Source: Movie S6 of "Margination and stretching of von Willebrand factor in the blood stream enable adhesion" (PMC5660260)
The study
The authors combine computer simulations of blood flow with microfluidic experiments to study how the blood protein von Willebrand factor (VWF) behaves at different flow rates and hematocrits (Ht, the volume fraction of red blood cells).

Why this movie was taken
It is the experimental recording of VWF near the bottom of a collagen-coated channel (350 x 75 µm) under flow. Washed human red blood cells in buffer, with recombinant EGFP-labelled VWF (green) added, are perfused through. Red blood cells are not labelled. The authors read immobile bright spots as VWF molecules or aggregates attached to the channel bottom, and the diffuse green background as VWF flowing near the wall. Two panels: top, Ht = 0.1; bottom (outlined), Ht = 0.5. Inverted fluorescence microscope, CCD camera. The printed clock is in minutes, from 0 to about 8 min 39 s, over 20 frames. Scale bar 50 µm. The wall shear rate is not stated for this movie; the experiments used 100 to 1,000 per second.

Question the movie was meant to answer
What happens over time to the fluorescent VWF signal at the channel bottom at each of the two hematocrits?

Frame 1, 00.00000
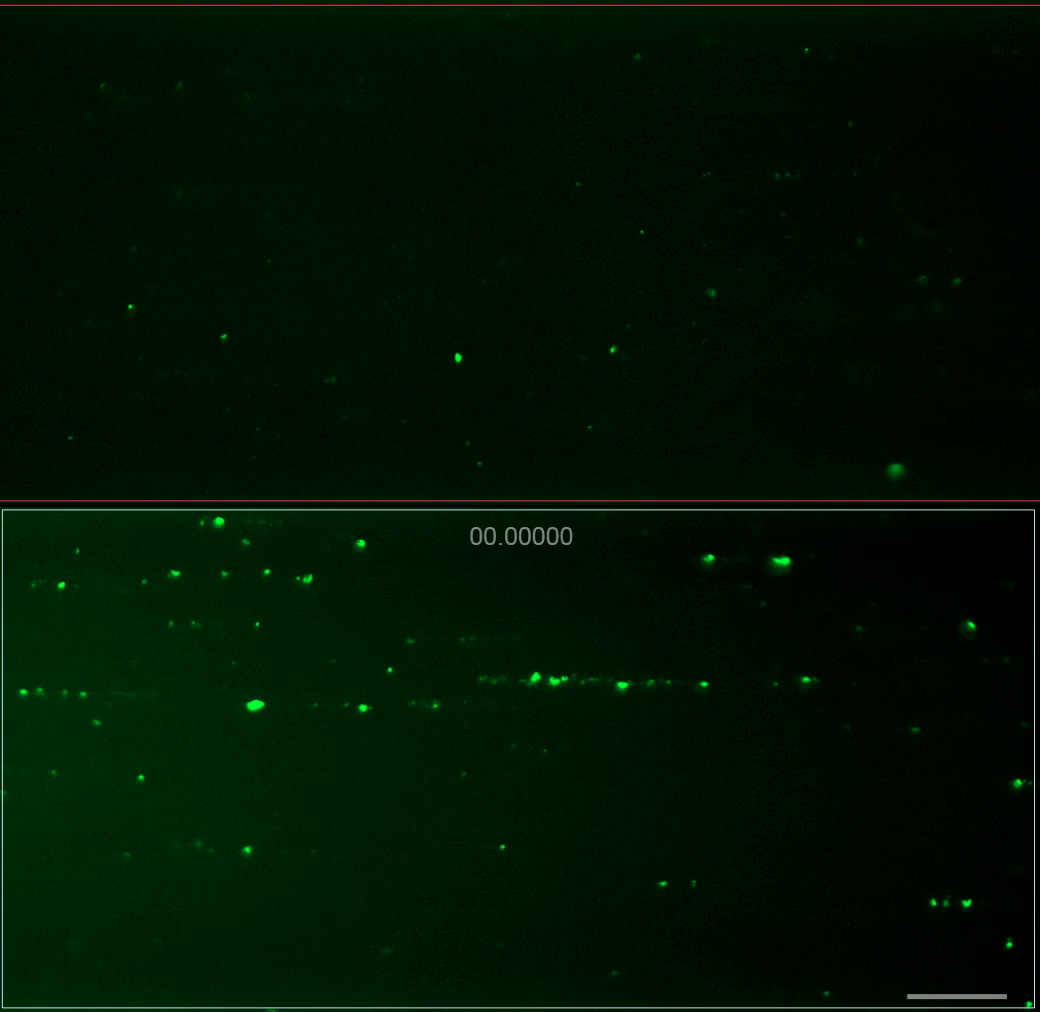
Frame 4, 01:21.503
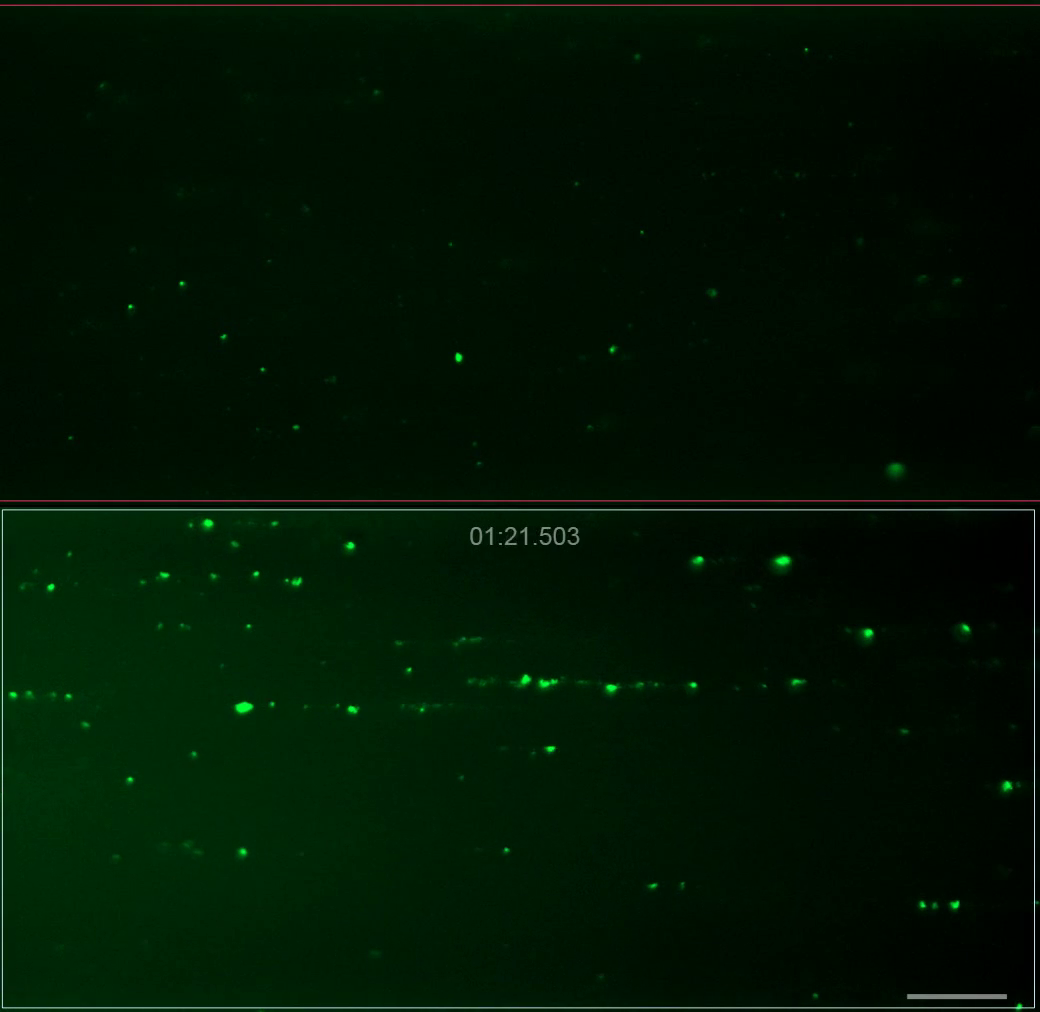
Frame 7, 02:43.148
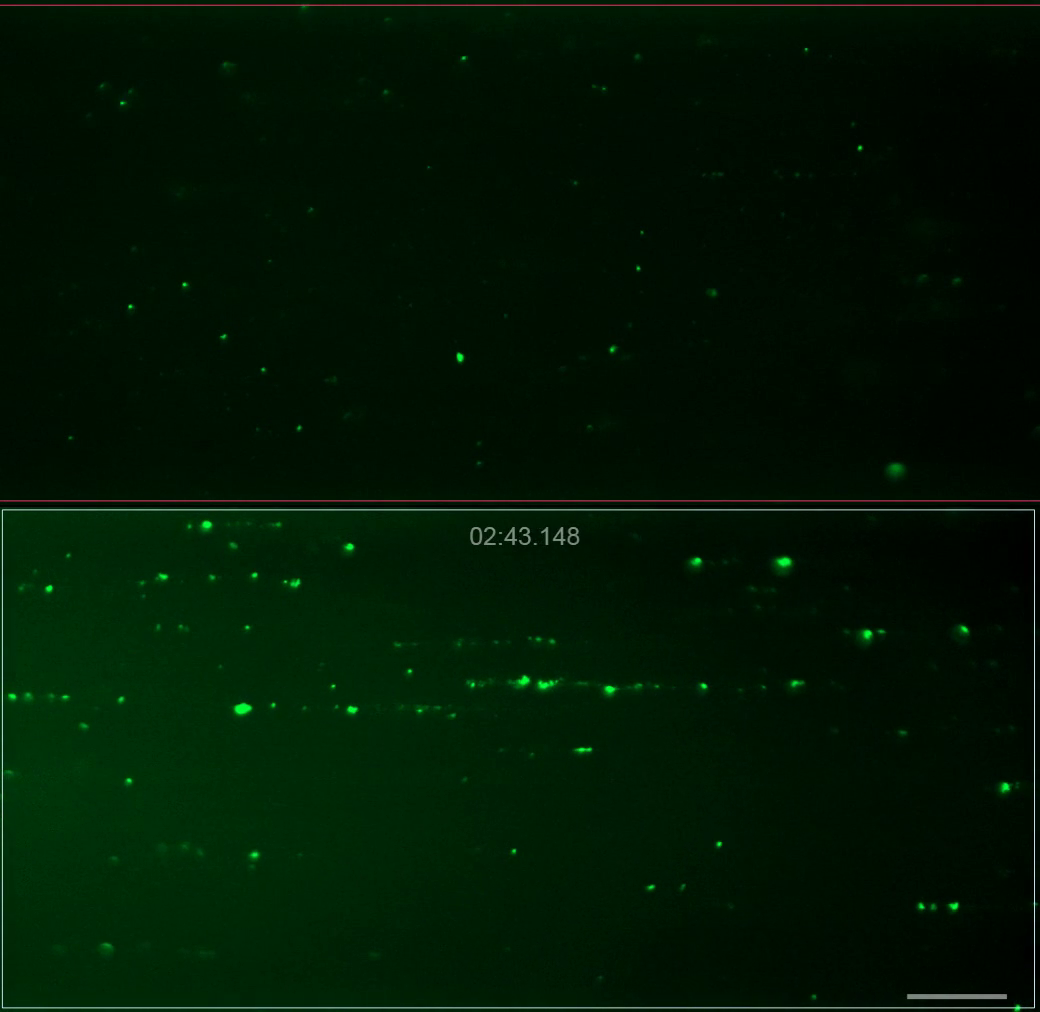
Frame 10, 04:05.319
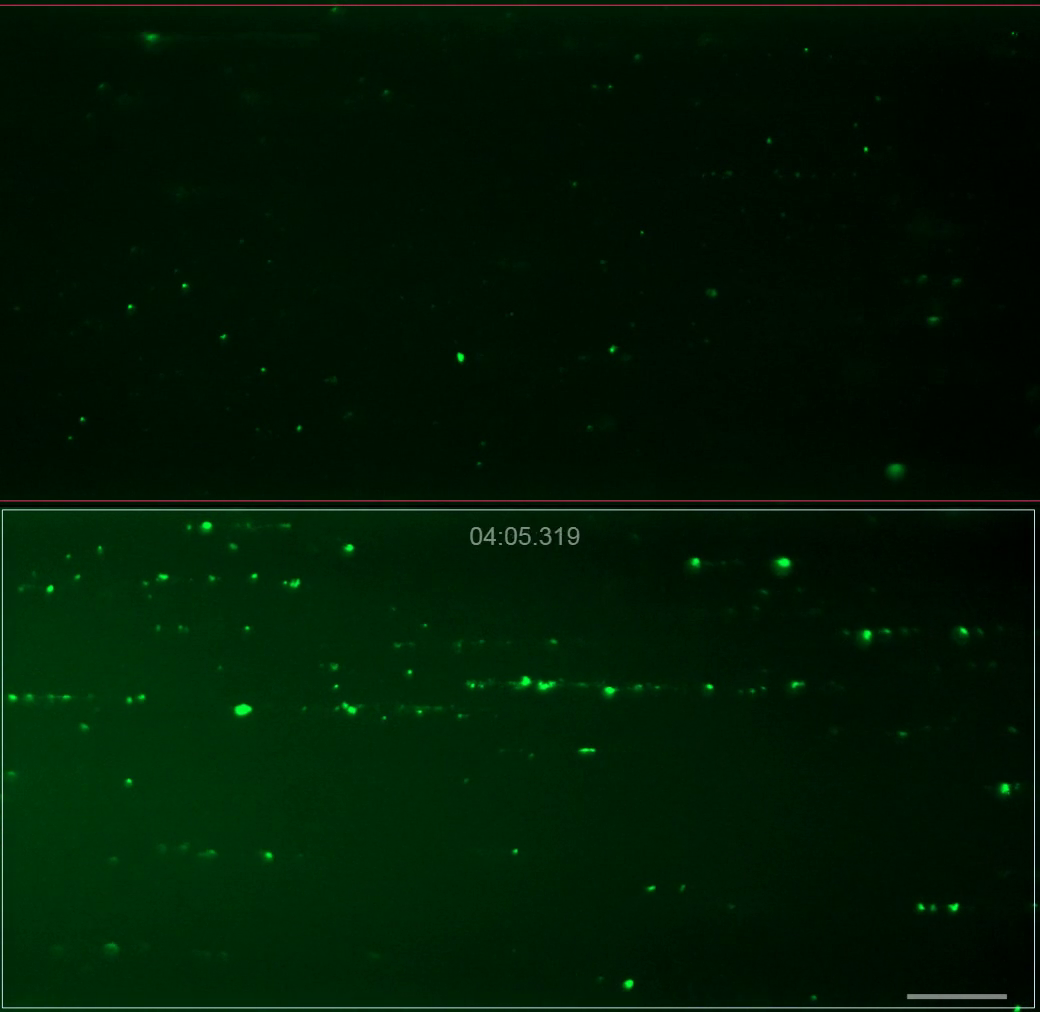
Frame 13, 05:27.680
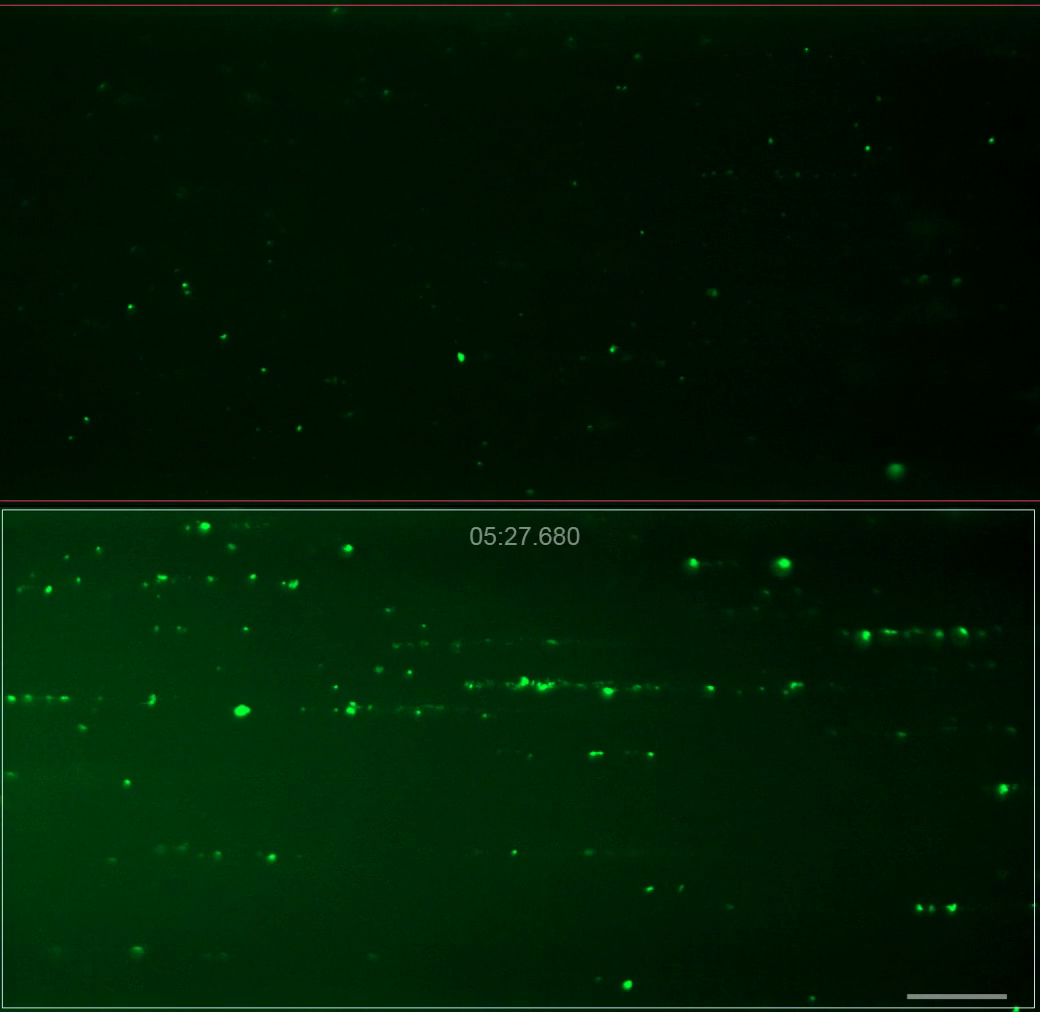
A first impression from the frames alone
Bound VWF grows as discrete beads in flow-aligned rows instead of covering the collagen evenly. Seen: new spots repeatedly appear between or just downstream of older deposits on the same flow line. The downstream row starts as two deposits about 45 µm apart, and the gap fills with several separate spots from about frame 11 that then persist. Much of the collagen between rows stays bare. No deposit was clearly seen to shed a piece. Inference: bound VWF, or the flow disturbance just behind it, may capture passing VWF. Other possibilities are invisible VWF strands already lying along these lines, scratches or fibres in the collagen, or fragments re-binding. Rows already exist at clock zero, so how they began is unknown.

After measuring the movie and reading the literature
Clotting-protein beads creep downstream and line up
In one recording of a collagen-coated channel with many red cells, 26 of 36 clearly new spots of the clotting protein VWF appeared on the same flow line as an older spot, mostly downstream of it, and some supposedly immobile spots crept along the flow.

No test here reaches the cause: the collagen is unseen, VWF has one colour, and frames are 27 s apart. Each hematocrit is one field. I also corrected an error: my first filter for faint precursors did not work, so birth counts in checks are replaced by a check.

The rows are real. At Ht 0.5, 26 of 36 clean new spots appeared on the same flow line as an older spot, within 40 um. Random placement gives 5.6, and shuffling along fixed rows gives 12.1. The nearest older spot lay upstream in 21 and downstream in 5. Removing births that might be a bead arriving from upstream leaves 16 against 2. The caution is that two rows supply 19 of the 36; six rows lean upstream and one the other way, which is not significant by sign test (p=0.125). Coverage rises only from 1.7% to 3.1%.

The first reader missed that some beads move. With a strict linker, 25 of 134 lasting tracks at Ht 0.5 and 11 of 55 at Ht 0.1 advance at least 4 um in the same direction, and none retreat. Tracks with no neighbour on their line show 7 against 0 in each panel. One bright bead glides about 20 um at near-constant brightness beside static neighbours. Flow direction is inferred from this motion.

Does creep build the rows? Perhaps in part, but not alone: creep is as common at Ht 0.1, where only 5 of 26 new spots are in line, near chance. Thinning the Ht 0.5 data to the same density still gives about 13. Capture at bound VWF fits the upstream bias, so the reader's inference is partly supported. Against it, only eight new spots stayed put, split 5 to 3. Hidden fibres or strands remain open, since rows exist at frame 1. Shedding is at most minor: 2 of 18 upstream neighbours dimmed clearly.

The source paper prints this field in Fig 7a at 500 per second, so the rows are visible there. Figs 1 and 3 and the supplement add nothing on rows. The text read calls spots immobile. VWF binding to VWF on collagen is established, and rolling is known for VWF-platelet aggregates. What may be new is the measured upstream bias and the one-way creep without added platelets; two closer papers could not be read. Faster imaging, two-colour sequential perfusion and imaging the collagen would decide.

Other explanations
1. Unseen fibres, scratches or VWF strands as tracks: about 25%, not excluded. For: rows exist at clock zero; faint streaks join some beads; static births are nearly balanced 5:3. Against: a passive line predicts no upstream bias; the corrected in-line excess is clear upstream at all distances (10, 14, 15 against about 3, 4, 5) but weak downstream (4, 8, 9 against 2, 4.4, 5.8; p=0.15, 0.05, 0.10). A line with beads creeping along it could give both.

2. Shedding and re-binding of fragments: about 10%. Upstream neighbours close by keep their brightness (median ratio 1.01, n=18); 2 of 18 lost over 30%, and 2 of 18 lost at least half of the birth's gain. Minor at most for visible loss; a small fragment from a saturated parent could be missed.

3. Uneven supply of VWF along some stream lines: about 10%. Accounts for rows, not the upstream bias with row heights fixed.

4. Artefact (drift, blur, mislinking, compression): about 5%. Static spots stay put and reverse creep is 0 of 134 and 0 of 55, but rows raise mislinking, and the axis-swapped control (20:16) understates this because rows are denser along the flow. Isolated tracks, 7:0 in each panel, answer it with small numbers.

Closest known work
PMC3488313 (opened in part), nearest: review reporting that fluid VWF binds VWF immobilised on collagen, dynamically and reversibly under flow, and forms a web-like network on collagen at high shear. Same: self-association on collagen. Left as new: measured in-line, upstream-biased arrival of beads and one-way creep without added platelets.

PMC7488753 (opened in part): overlapping authors; VWF-platelet strings and aggregates roll on VWF-coated channels near 4000 per second. Same: movement along a surface. Differs: platelets, shear, coating.

PMC5567343 (opened in part): tethered single VWF elongates in flow; no deposit creep in passages read.

PMC12687593 (opened in part): simulated VWF-platelet aggregates near walls.

PMC6443961 (opened in part): VWF strings in flow on endothelium or collagen.

PMC7367192 (opened in part): nothing relevant found.

Colace and Diamond 2013 and Sing et al. 2013, seen only as references, are probably closer and could not be read, so novelty is uncertain.

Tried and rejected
My first precursor filter (sign error; checks superseded by 41). Random deposition at Ht 0.5 (three nulls). Drift as source of creep. Low density as the reason Ht 0.1 lacks rows. Shedding as main source (2 of 18). Visible arrivals as main source (3 of 36). Beads generally stopping against the next bead (no support). Creep as sufficient cause of rows (equal at Ht 0.1). First script returned nothing.

